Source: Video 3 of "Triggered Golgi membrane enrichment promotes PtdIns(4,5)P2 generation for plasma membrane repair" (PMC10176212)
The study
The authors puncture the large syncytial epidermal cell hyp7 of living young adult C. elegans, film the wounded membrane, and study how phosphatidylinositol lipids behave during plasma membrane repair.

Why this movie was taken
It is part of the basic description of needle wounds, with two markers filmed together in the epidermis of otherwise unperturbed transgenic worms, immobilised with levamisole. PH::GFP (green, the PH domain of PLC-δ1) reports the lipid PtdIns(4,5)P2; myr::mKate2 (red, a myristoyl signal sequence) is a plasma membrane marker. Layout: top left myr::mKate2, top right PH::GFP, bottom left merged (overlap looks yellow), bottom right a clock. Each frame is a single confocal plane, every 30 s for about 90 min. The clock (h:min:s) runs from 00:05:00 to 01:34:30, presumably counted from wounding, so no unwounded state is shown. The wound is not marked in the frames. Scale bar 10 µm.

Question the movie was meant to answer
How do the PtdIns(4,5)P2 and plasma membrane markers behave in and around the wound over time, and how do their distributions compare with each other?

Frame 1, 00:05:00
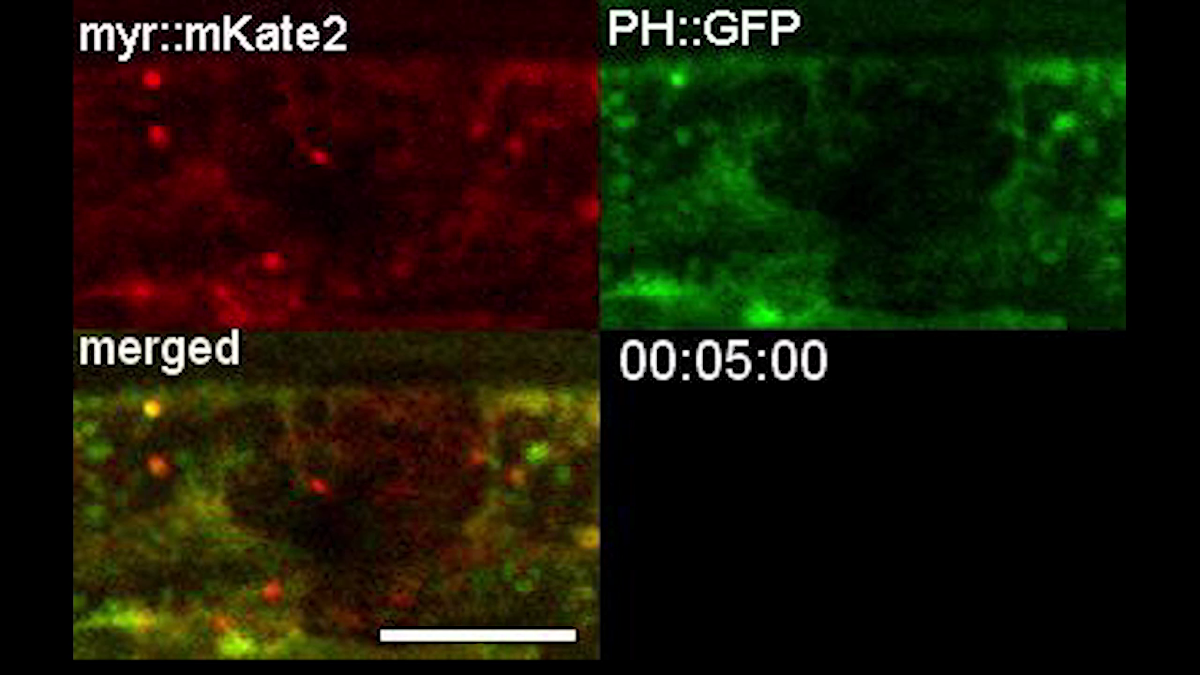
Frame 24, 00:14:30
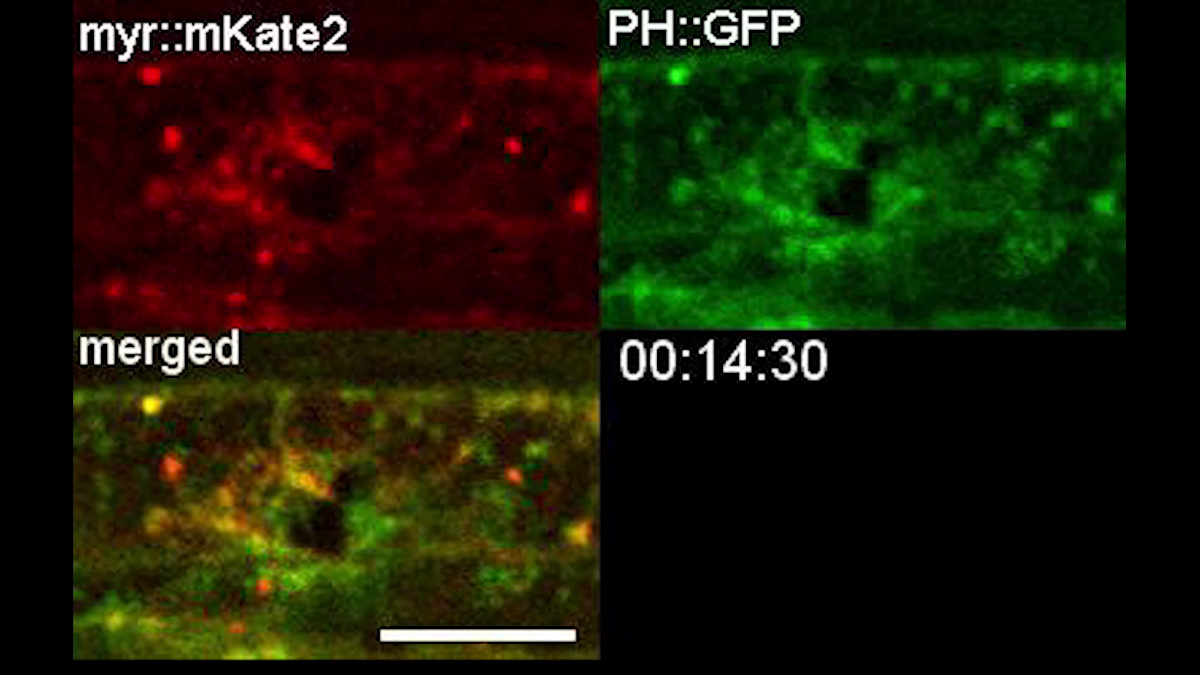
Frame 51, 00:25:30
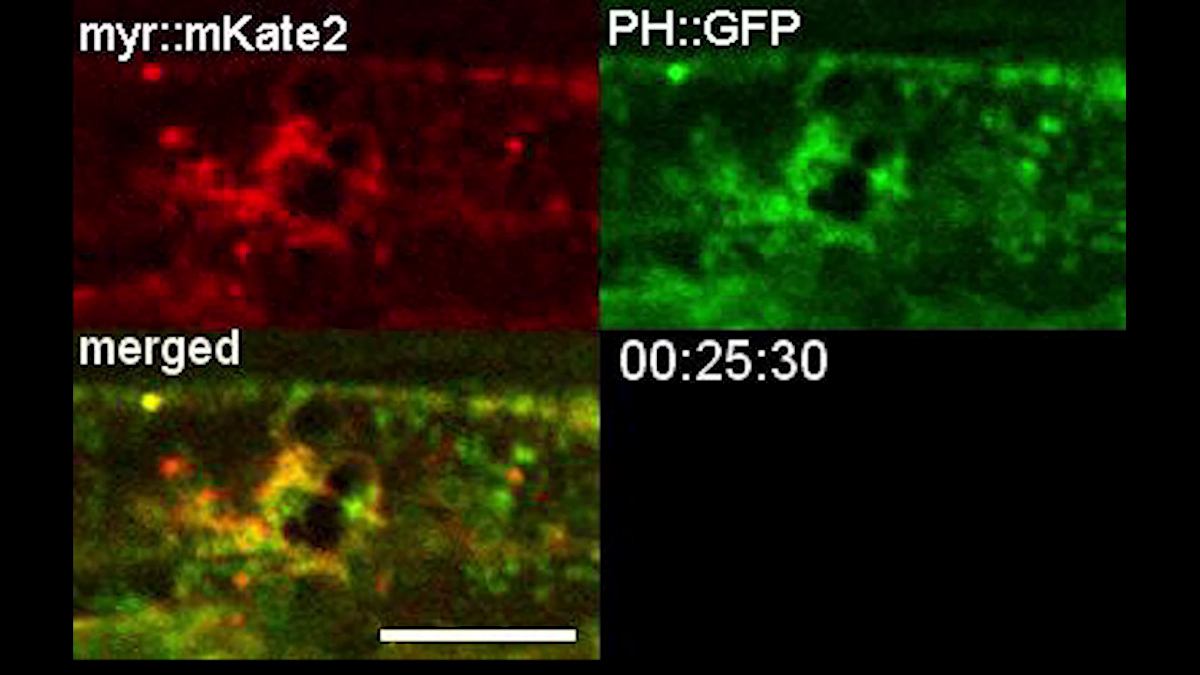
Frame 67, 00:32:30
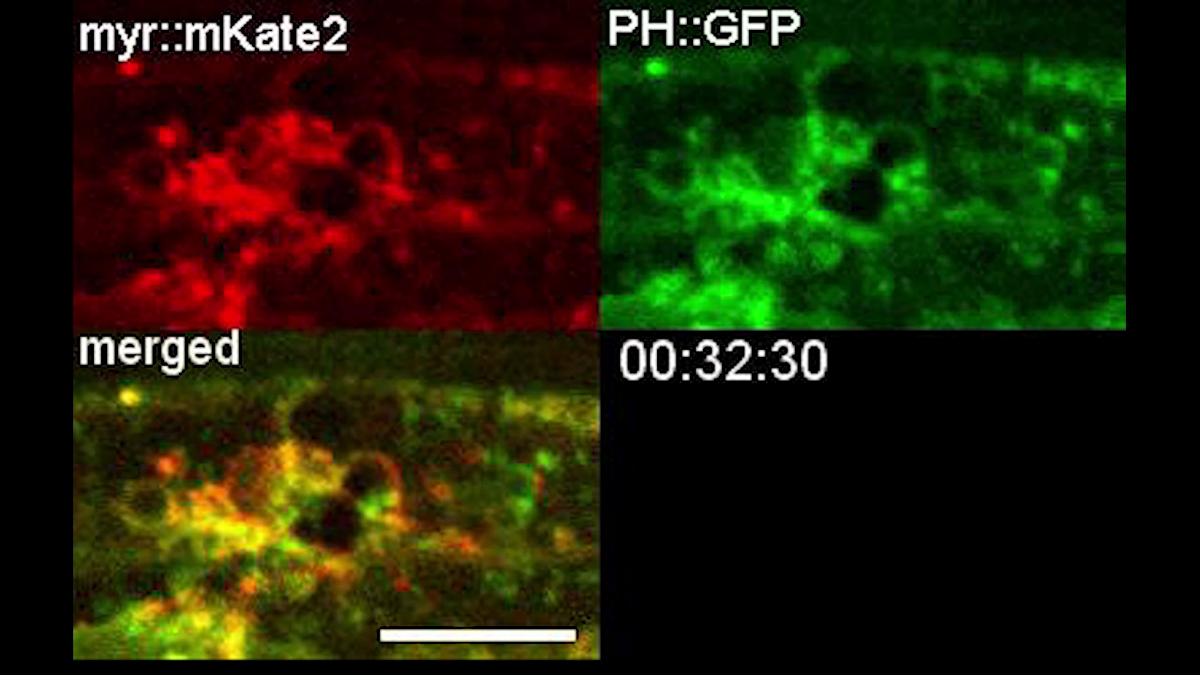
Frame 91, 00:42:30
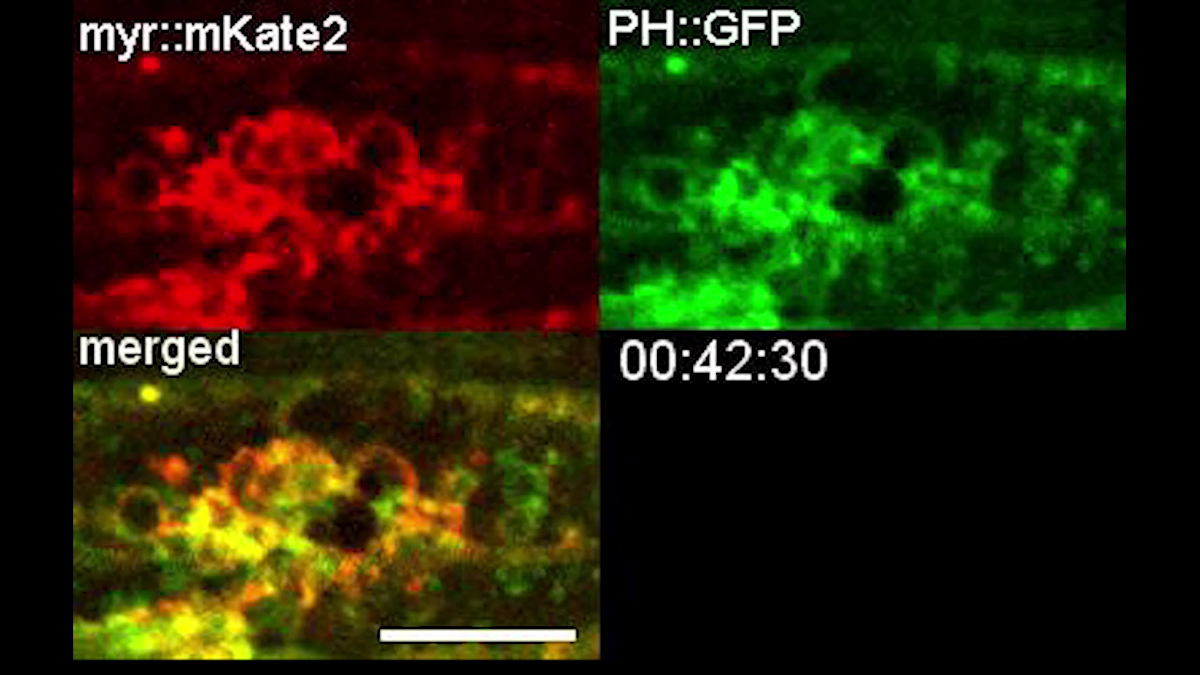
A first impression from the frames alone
PtdIns(4,5)P2 signal is lost from, then restored to, membrane far beyond the hole while the general membrane marker barely changes. Seen: at 5 min PH::GFP is strongly reduced across a zone several times wider than the core, while myr::mKate2 largely remains there. PH::GFP refills by about 13 min without a matching myr::mKate2 rise, and the core stays dark. Known: calcium-activated phospholipase C consumes this lipid, and the PLC-δ1 PH domain also binds IP3, so it can leave membrane either way. Inference: the wound sends a local lipid-depleting signal that ends before most membrane gathers. Because there are no cell borders, the size of the zone could report how far that signal spread within the syncytium.

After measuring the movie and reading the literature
Wounding can transiently clear a lipid signal
In two filmed worm skin wounds, but not in two others, a marker for the lipid PtdIns(4,5)P2 was missing well beyond the hole and came back over minutes; in the one with a general membrane marker, that marker dimmed much less, and a similar wide transient loss was published in this same cell in 2020.

The epidermis of the worm is one large shared cell, so no cell borders confine what a wound does. What cannot be tested comes first: there is no z-stack, no pre-wound frame of this site, no IP3-insensitive sensor and no phospholipase or calcium data, so the cause of the dark zone is open.

What is seen is sound. In this one wound the probe-poor zone is about 13 by 12 µm around a core 3 µm wide (with lengths corrected to the 19.3 px/µm bar of). With the core as floor, PH::GFP in the zone is 0.25 of its surround at 5 min and 0.91 at 12.5 min; myr::mKate2 goes from 0.70 to 0.88. The membrane marker is thus lowered by 30%, not untouched. The surround keeps its green level, which removes scaling and bleaching, and about 60% of the refill precedes two refocus-like steps.

It is not a general response in these films. Of four early wound movies two show it: this one and Video 6, where PH::GFP is nearly absent for 6 µm on one side and refills over about 30 min. Videos 2 and 10 have bright signal up to the hole. Videos 4 and 7 are too late. The membrane-marker contrast rests on one movie.

The best reading, at about 50%, is that membrane briefly loses this lipid, or the probe's hold on it, and regains it locally. Focus alone should dim both markers; loss of soluble probe should refill faster, judging by the paper's bleaching curves. Several measurements speak against it. Red in the zone is nearly featureless and uncorrelated with green, the border is steep and faintly rimmed in red here but gradual in Video 6, and in Video 6 the PtdIns4P probe is also low and falls further while PH::GFP rises. A torn or dented apical sheet therefore stays at about 35%. Phospholipase C is plausible from earlier work but untested, as is zone width as a measure of signal spread.

The main point is already in print. The source says PH::GFP is temporarily depleted and recovers in minutes, and its Fig. S1A at 0.25 h shows dim PH::GFP beside bright membrane marker. Taffoni and colleagues reported, in this cell with this probe domain, 'a rapid but transient disappearance of the signal in a larger area than the wound'. What is left is a small extension: minutes of persistence after needle wounds in two animals, and one same-cell comparison with a membrane marker.

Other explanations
1) Structural: apical membrane torn, dented or covered by another sheet, with red from deeper membrane or haze. About 35%. For: steep V3 edge with faint red rim, red low, no red-green correlation, presence in only some wounds. Against: red well above core floor (38 vs 15); green refills before red rises; V6 edge is gradual. A z-stack is needed; none exists.
2) Focus or tilt alone. About 8%. For: single plane, refocus-like steps. Against: channels differ strongly, about 60% of refill precedes the steps, V6 repeats the loss.
3) Leakage or exclusion of soluble PH::GFP. About 6%. For: P4M, described as largely cytosolic, is also low in V6. Against: fast exchange in FRAP of intact cells.
4) Bleaching or display scaling. About 1%: surround green flat.
IP3 binding rather than lipid loss cannot be separated from the leading explanation.

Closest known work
PMC7043892, Taffoni 2020 (opened, passages), nearest: same cell, GFP::PH-PLC1delta, laser wound, 'rapid but transient disappearance of the signal in a larger area than the wound'; seen at 15 s, then reappears. Same: wide transient loss. Differs: laser, domains reorganised within 15-30 s rather than minutes, membrane marker GFP::CAAX in a separate strain. Its videos were not viewed.
PMC8755444 (opened, passages): toxin-driven calcium entry removes PH-PLCdelta from mammalian epithelial membrane, not explained by PtdIns4P loss. Same probe, candidate mechanism; different cell and injury.
PMC7855202 review (opened, passages): Gq and PLC-beta EGL-8 required for wound calcium in this epidermis; no lipid imaging found.
PMC10176212, the source (opened): temporary depletion reported.
Vaughan 2014 and Meng 2020: cited by the source, not opened.
Left as new: same-cell comparison with a membrane marker in 1 wound, and persistence for minutes after needle wounds in 2.

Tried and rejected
An off-worm strip as black level: rejected, it reads about 28 in both channels, brighter than the green zone. My first scale of 21.3 px/µm: wrong, replaced by 19.3. A steep edge as a general feature: dropped, V6 is gradual. Wide loss as a general response: dropped, V2 and V10 lack it. Refill front: V3 kymographs show some narrowing from the edges plus general brightening, undecided; V6 a plateau. V4 and V7: too late. Zone width as signal spread: untestable with two zones and no calcium reporter.

